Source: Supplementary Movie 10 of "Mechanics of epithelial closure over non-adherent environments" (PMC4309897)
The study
The authors grow epithelial cell sheets on micropatterned surfaces that contain a region to which cells cannot adhere, film the sheet around this gap, and test how gap size and shape, cell-cell adhesion and contractility affect what the sheet does.

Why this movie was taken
Most of the work uses HaCaT human keratinocytes; here MDCK cells, a simple epithelial cell line with more cell-cell rearrangement than HaCaT, are put on the same pattern for comparison. No drug or knockdown is mentioned for this movie. Single panel, phase contrast. The red overlay marks the area printed with fibronectin, where cells can adhere; the dark circle without red is the non-adhesive gap, 100 µm in diameter, blocked with Pluronics. In the general protocol cells are seeded at high density, allowed to adhere for 1–2 h, and floating cells are washed off before imaging. The printed clock runs from 00:00 to 40:00 h over 61 frames (about 40 min per frame if evenly spaced). Scale bar 50 µm.

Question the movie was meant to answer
How do MDCK cells on the adhesive area behave at the edge of the non-adhesive gap over time, and does the size or outline of the open gap change?

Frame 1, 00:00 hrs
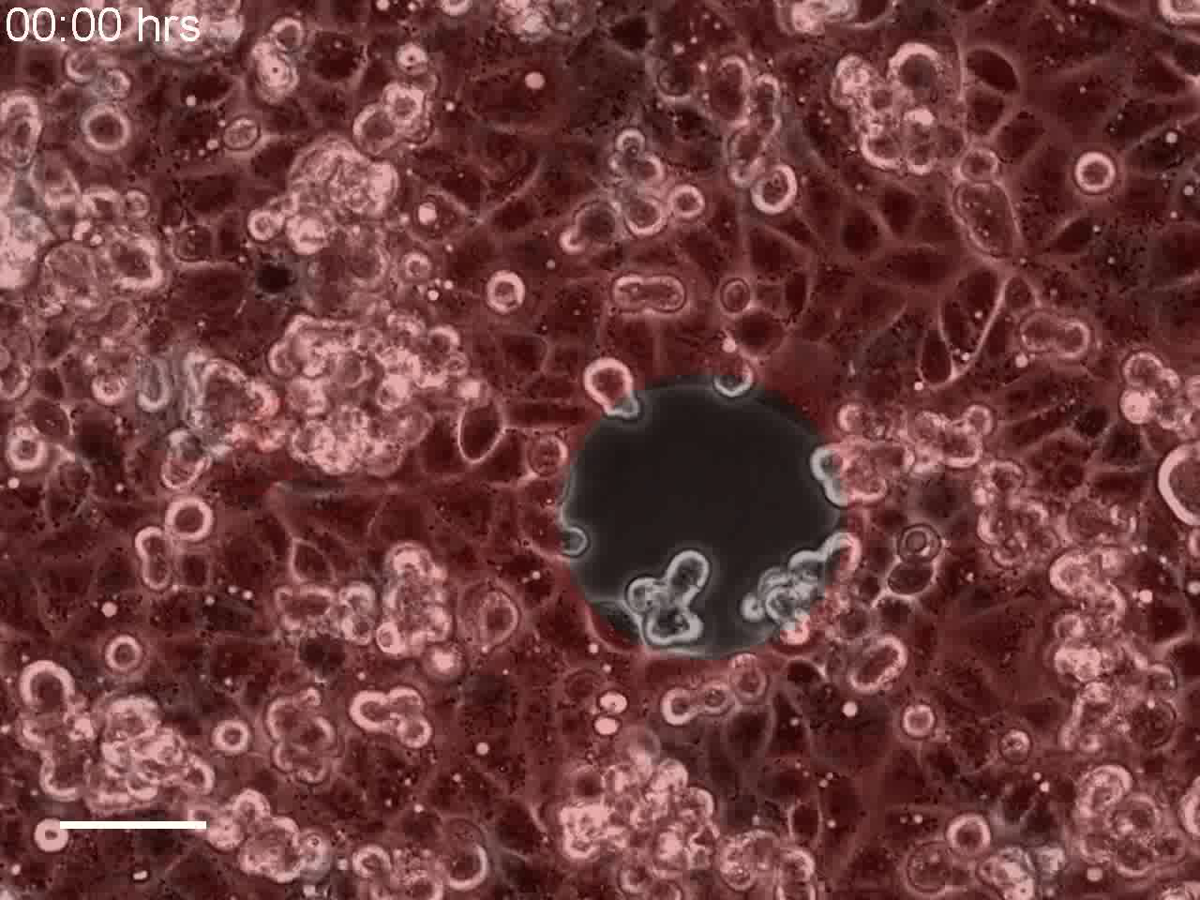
MDCK cells, an epithelial line derived from dog kidney, hold to fibronectin through integrins and to one another through E-cadherin junctions coupled to actomyosin. In ordinary gap closure, edge cells crawl inward on lamellipodia while a contractile actin cable can draw the margin in like a purse string. Pluronics on the circular gap deny integrins a foothold, so crawling should fail there. Cells could cover it only as a suspended sheet, held by its junctions and pulled by contraction at the free edge against the tension of the tissue behind. The experiment asks whether MDCK cells, which exchange neighbours more readily than HaCaT keratinocytes, can do this.

At the start, the cells have already attached and spread into a nearly continuous layer of flat polygons on the fibronectin. Many rounded, phase-bright cells and clumps sit on top, probably surplus cells from the dense seeding that found no free substrate; some may be dying or dividing. The sheet stops at the printed boundary, leaving the gap fully open and close to its patterned 100 µm circle. The few cells within it, at the rim and in two small clusters, stay round and unspread, as expected without matrix to grip. Phase contrast cannot show whether an actin cable lines the edge.

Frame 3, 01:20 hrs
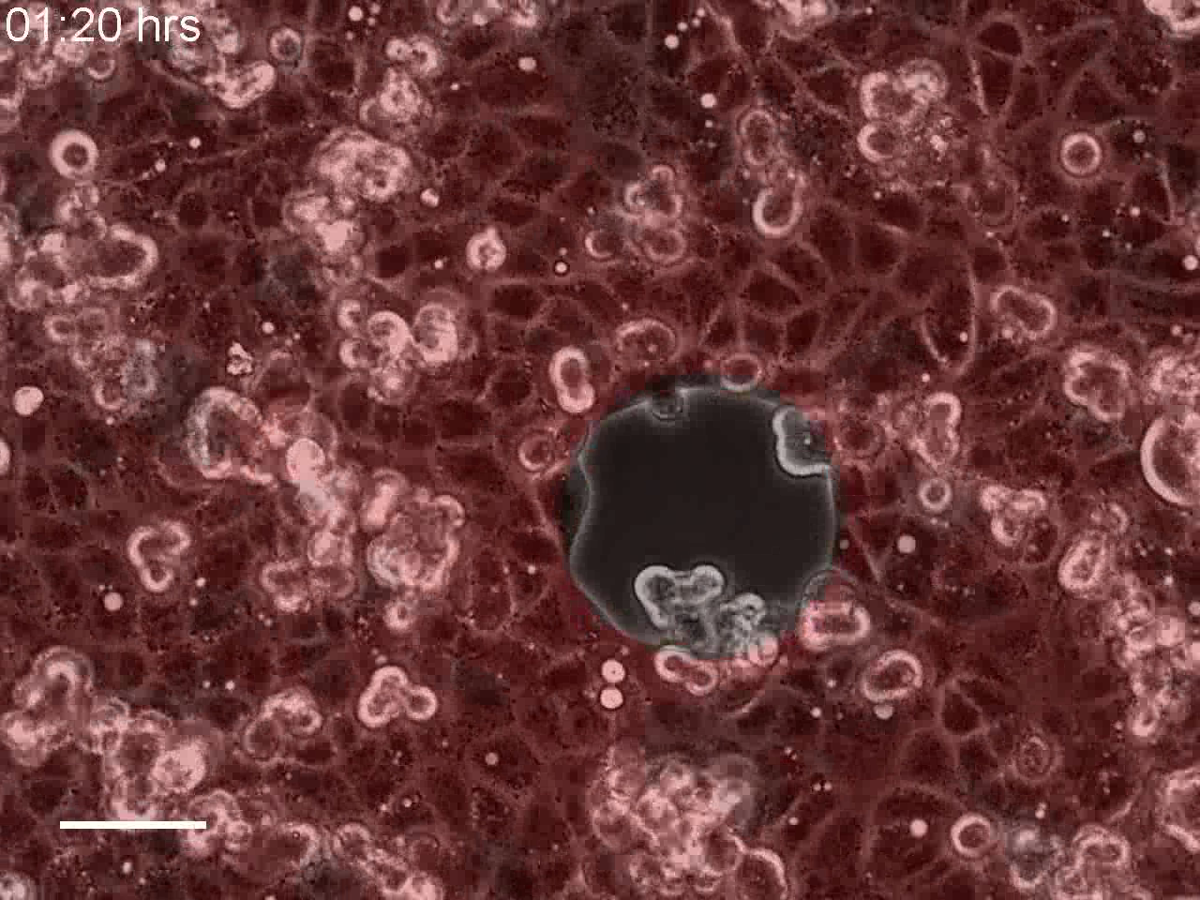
The sheet is packing more tightly and starting to push a thin lip over the non-adhesive gap. Some surplus cells have probably squeezed into the layer: the large clump beside the gap breaks up and shrinks, and smaller, more closely fitted polygons show where it lay. Others may simply have moved or detached. Extra cells would crowd the layer and could help push its margin outward.

Edge cells now overhang the printed boundary in short stretches, most clearly on the side facing that clump, where one lobe bulges several micrometres inward. The opposite margin shows a slighter overhang, so image drift alone cannot explain it. Since integrins find no grip there, these lips are probably held by neighbours and the cells' own cortex. An outward bulge fits local protrusion or crowding better than a taut purse string.

The two clusters inside the gap come together but stay rounded, consistent with cells sticking to each other rather than to Pluronics. The gap remains almost fully open.

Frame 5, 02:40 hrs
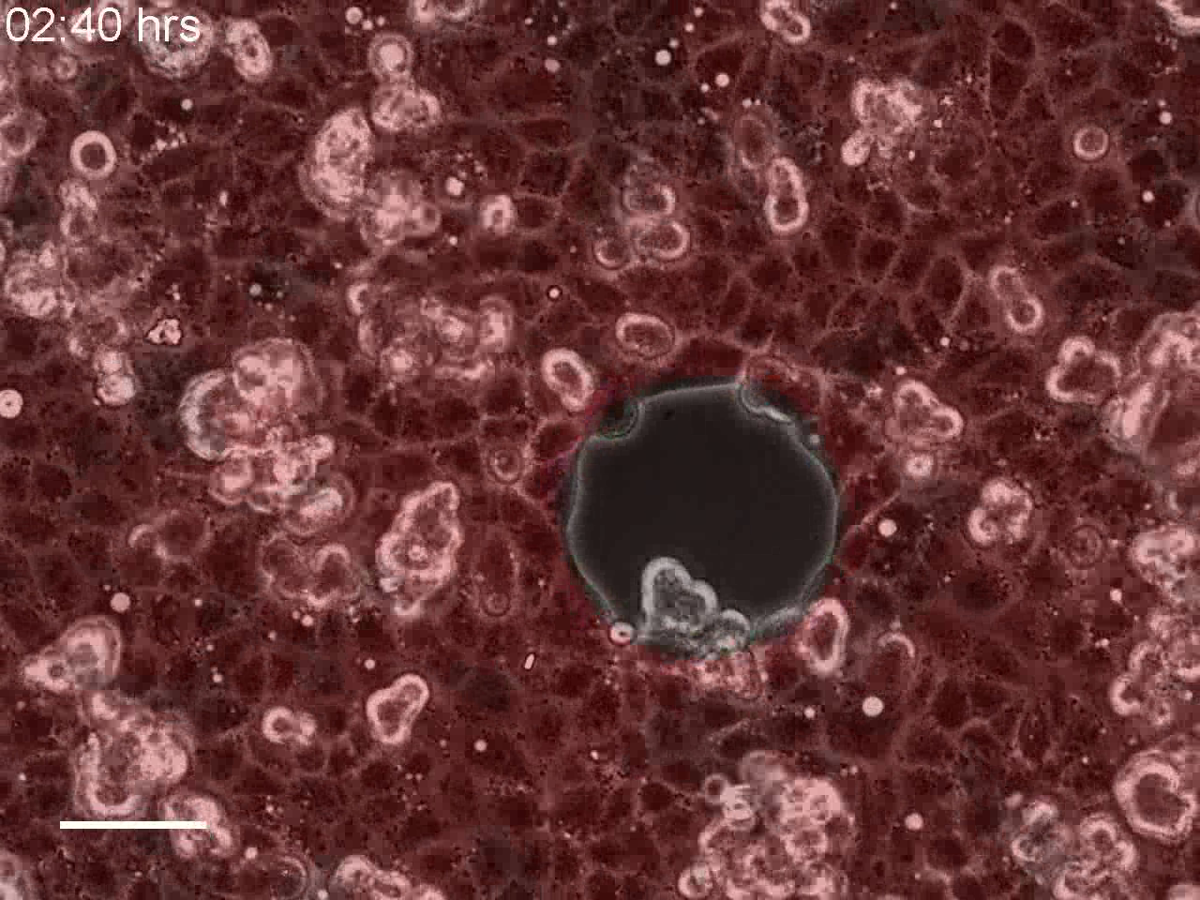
The sheet's free edge is rounding up rather than advancing. The lobe that bulged over the Pluronics is still there at 02:00 but has flattened by 02:40, leaving a smoother margin with only a thin overhang. Without integrin grip, a protrusion has nothing to hold it forward, so cortical tension and pull from cells behind probably drew it back. Tension along the edge, perhaps from actomyosin shared between neighbours, would also smooth the outline, though phase contrast cannot show a cable. The earlier bulge therefore looks like a transient protrusion, not the start of closure.

A bright, rounded cell or small group on the rim flattens to a thin crescent, probably spreading onto or joining the margin. The cluster inside the gap draws into a compact heart shape against the rim, and several clumps on the sheet tighten or merge, consistent with E-cadherin adhesion and cortical contraction. The gap stays almost fully open.

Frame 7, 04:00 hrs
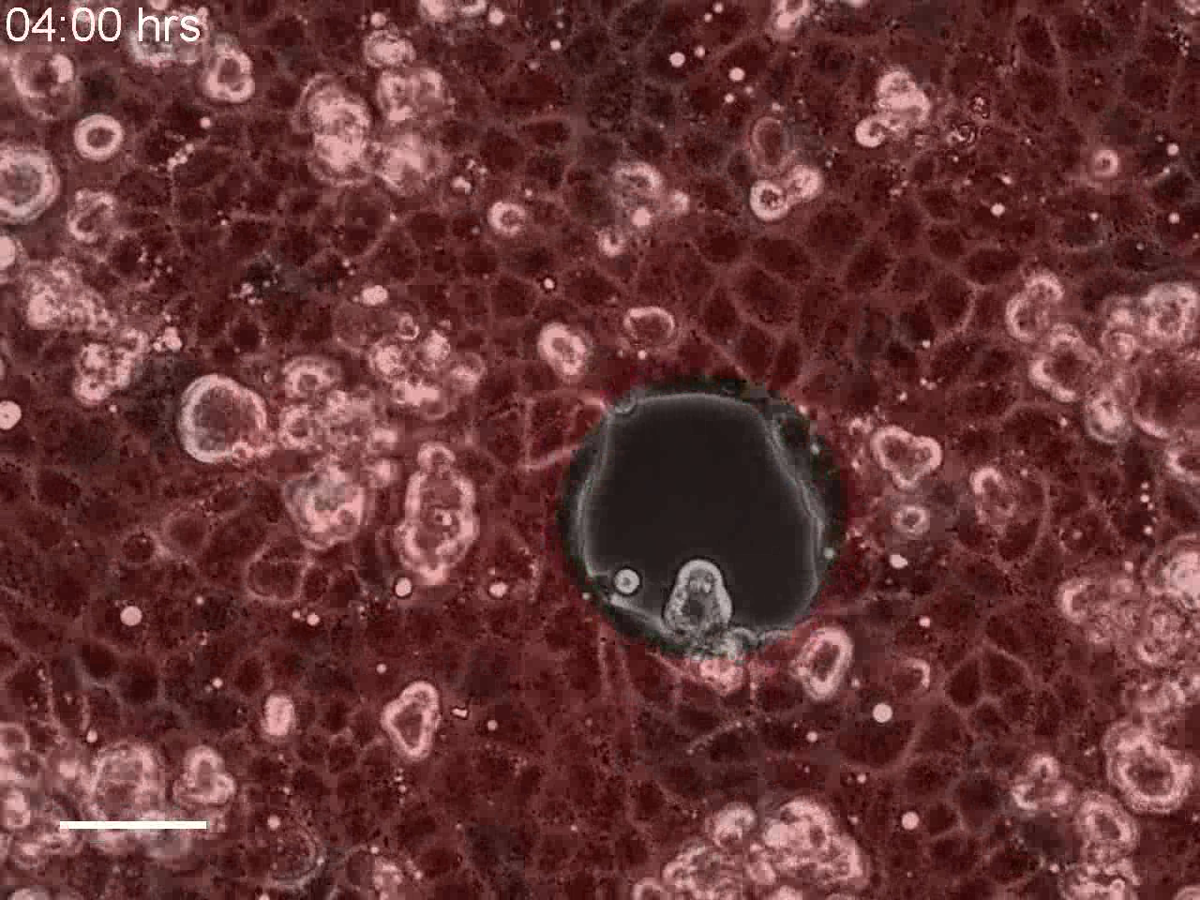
The sheet is now advancing over the Pluronics, and its free edge is straightening as it goes. Overhang widens at 03:20 and more by 04:00. It is deepest, about 15 µm, on the side opposite the old lobe, along the margin where the bright rim cell or group had flattened to a crescent; on the lobe side it reaches only about 5–10 µm. The open gap shrinks by roughly a tenth of the printed area, from near-circular to a blunt polygon. These overhangs are no more than about one cell wide, so edge cells with no integrin grip beneath their fronts may be held by neighbours, by their own rear on the fibronectin, or both. Crowding or protrusion could push the margin out, while tension along it pulls it into chords between corners. Such straightening fits shared actomyosin contraction better than free lamellipodia, though no cable is resolved. My earlier view that the edge was not beginning closure was premature, although this advance could still reverse.

The cluster in the gap rounds from a heart into a dome still held at the rim. On the sheet, part of one clump compacts into a smooth sphere, while nearby raised cells flatten into polygons, so surplus cells probably continue to join the layer.

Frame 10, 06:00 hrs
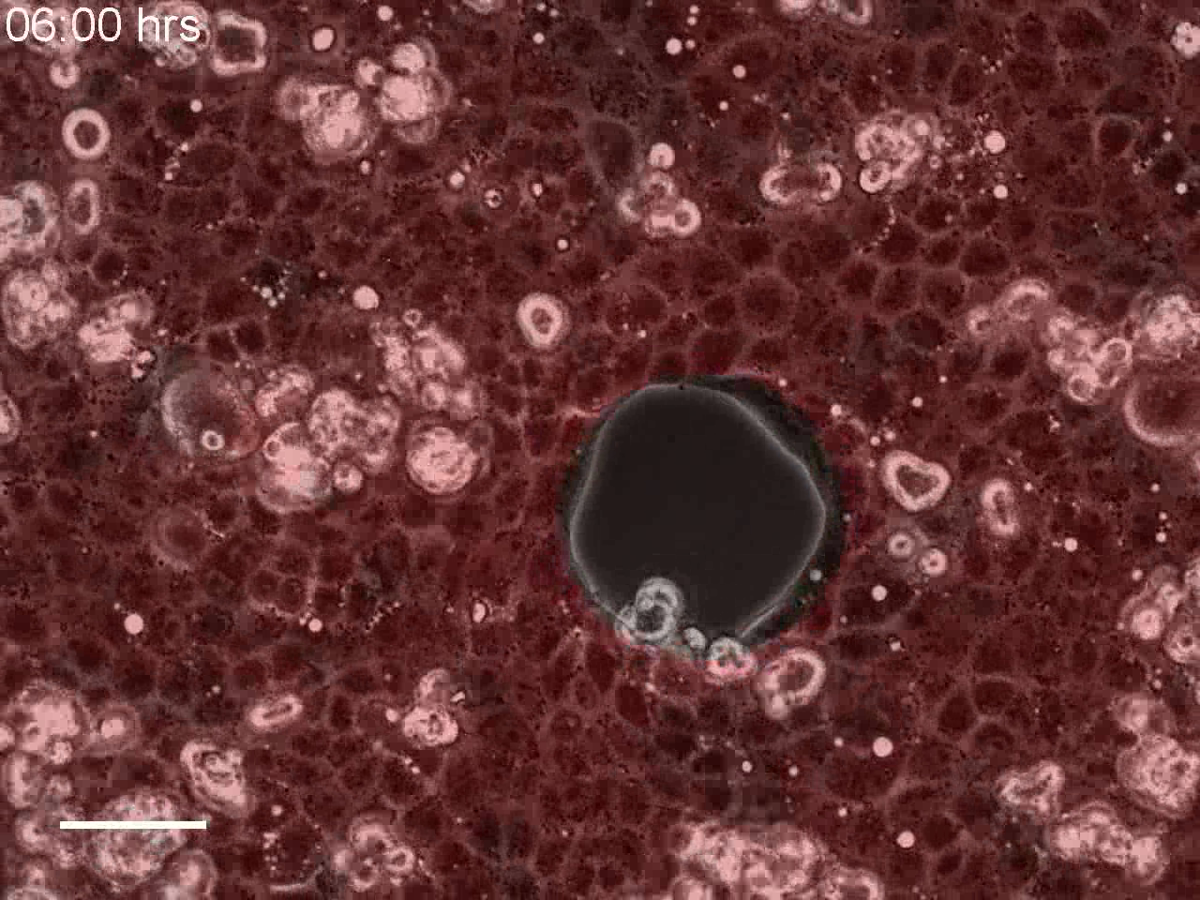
The suspended margin is being reshaped rather than continuing inward. By 04:40 the edge has pulled back almost to the fibronectin boundary along one stretch, while the adjoining arc has become a long, straight chord standing about 15–18 µm over the Pluronics. By 05:20 a second chord spans the neighbouring arc, and the two meet at a blunt corner that itself stands some 7–10 µm inside the boundary and persists to 06:00. The first chord meanwhile eases back to about 10–13 µm. The open gap is smallest at 04:40 and slightly larger by 06:00, so the edge gives back part of its gain while it changes shape.

A corner held off the fibronectin cannot be pinned there by integrins at its tip. It may mark a junction between edge cells, whose rears, about a cell width back, could still grip fibronectin. If such a hold or a junction yields, the edge would fall back locally, explaining the reversals. Shared actomyosin tension remains an inference.

The cluster in the gap slides along the rim and shrinks, with a few rounded cells left along the margin; some may have joined the sheet. On the layer, an elongated clump compacts into a ball, consistent with cadherin adhesion and cortical tension.

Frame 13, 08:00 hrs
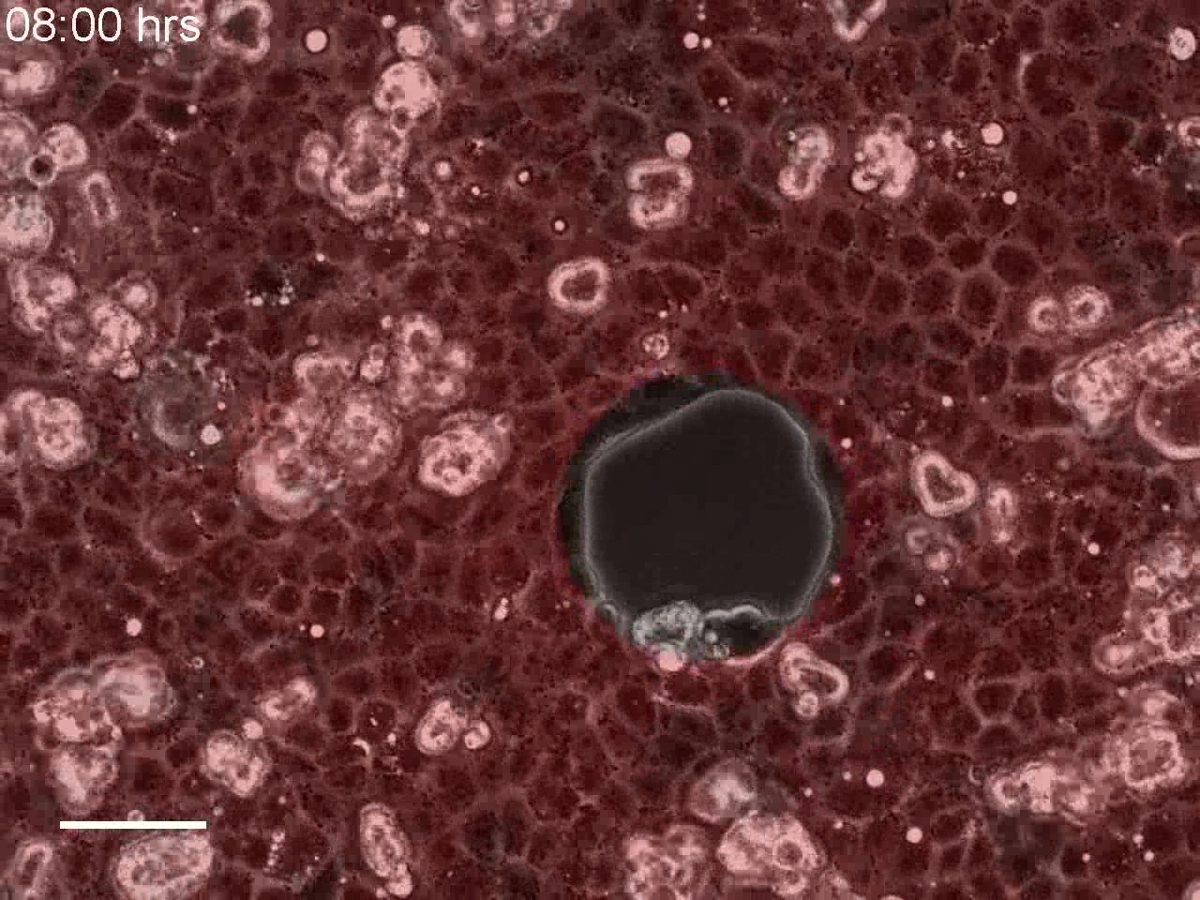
The suspended edge keeps trading ground around the circle. The side that lay closest to the fibronectin now stands out over the Pluronics: within one 40 min interval, by 07:20, a new straight chord spans it about 12 µm inside the boundary, and it holds that depth to 08:00. Over the same period the long chord next to it relaxes from about 10–13 µm to roughly half that, and the lower chord opposite falls back almost to the printed boundary, so the open area shrinks little. Local advance paired with retreat elsewhere suggests that edge cells can extend and stay out over the Pluronics for hours, but cannot secure the gain. Tension, changing anchorage and movement in the sheet behind could each shift the balance; the frames do not separate them.

A rounded cell or pair at the rim moves onto the gap beside the resident cluster by 07:20. By 08:00 a thin, scalloped lip lies there instead, so it has probably flattened and joined the margin through cadherin contacts. Surplus clumps on the layer keep rounding and merging, showing that many cells still remain outside it.

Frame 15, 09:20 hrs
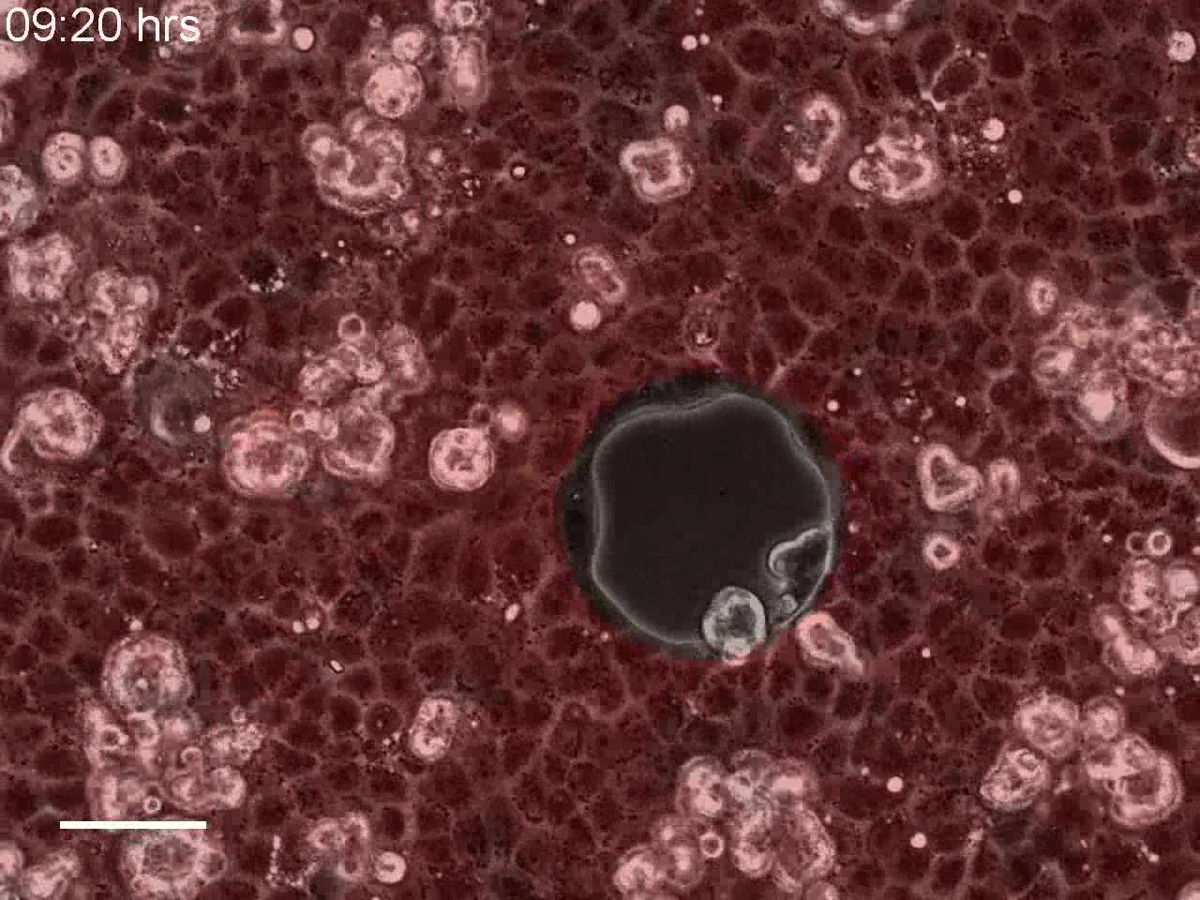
The rim cells are moving along the edge rather than closing the gap. The resident cluster compacts into a smooth dome and shifts about 20 µm around the circle. The scalloped lip beside it travels the same way, swelling by 08:40 into a lobe that curls over the Pluronics by 09:20, with small rounded bodies between them. My reading that this lip had joined the margin was too firm: it may be a cell or small group held only loosely by cadherin contacts. Its curled outline fits a protrusion that finds no integrin grip. Local flow in the sheet could carry both along, as could movement of their own.

The suspended edge is also reshaped. One long chord relaxes outward into a corner nearer the fibronectin, while the arcs on either side bow slightly farther in. This again fits shifting tension between anchors, with little net change in open area. On the layer, several surplus clumps separate into tight balls.

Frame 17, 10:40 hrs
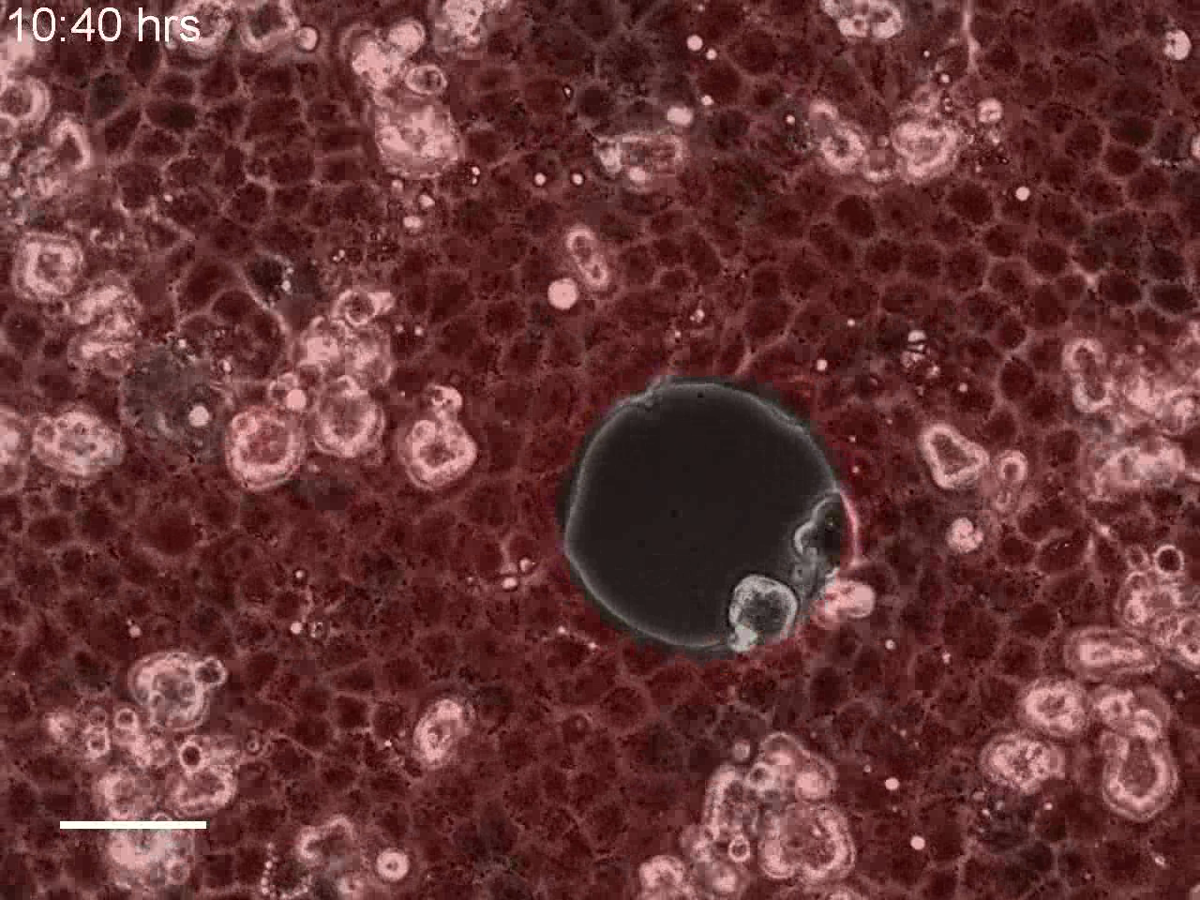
The sheet has lost most of its foothold over the Pluronics and is withdrawing to the fibronectin boundary. By 10:00 one broad overhang, about 10 µm deep at 09:20, has collapsed to a corner at the printed edge. By 10:40 the neighbouring arcs have drawn back too, so the open gap returns to nearly its full circle, with only thin overhangs left. This clear net reopening goes beyond the trading of ground I described earlier.

Edge cells gave up in an hour or so what they had held for much longer, which suggests that tension from the sheet behind overcame a margin with no integrin grip. Failing anchors or weaker protrusion could also explain it. Beside the curled lobe, the margin appears to sit slightly behind the boundary, on the fibronectin.

The lobe narrows without advancing, while the resident dome slides about 10 µm along the rim toward it. A raised cell or small group on the layer also moves up to the rim there, possibly held by cadherin contacts.

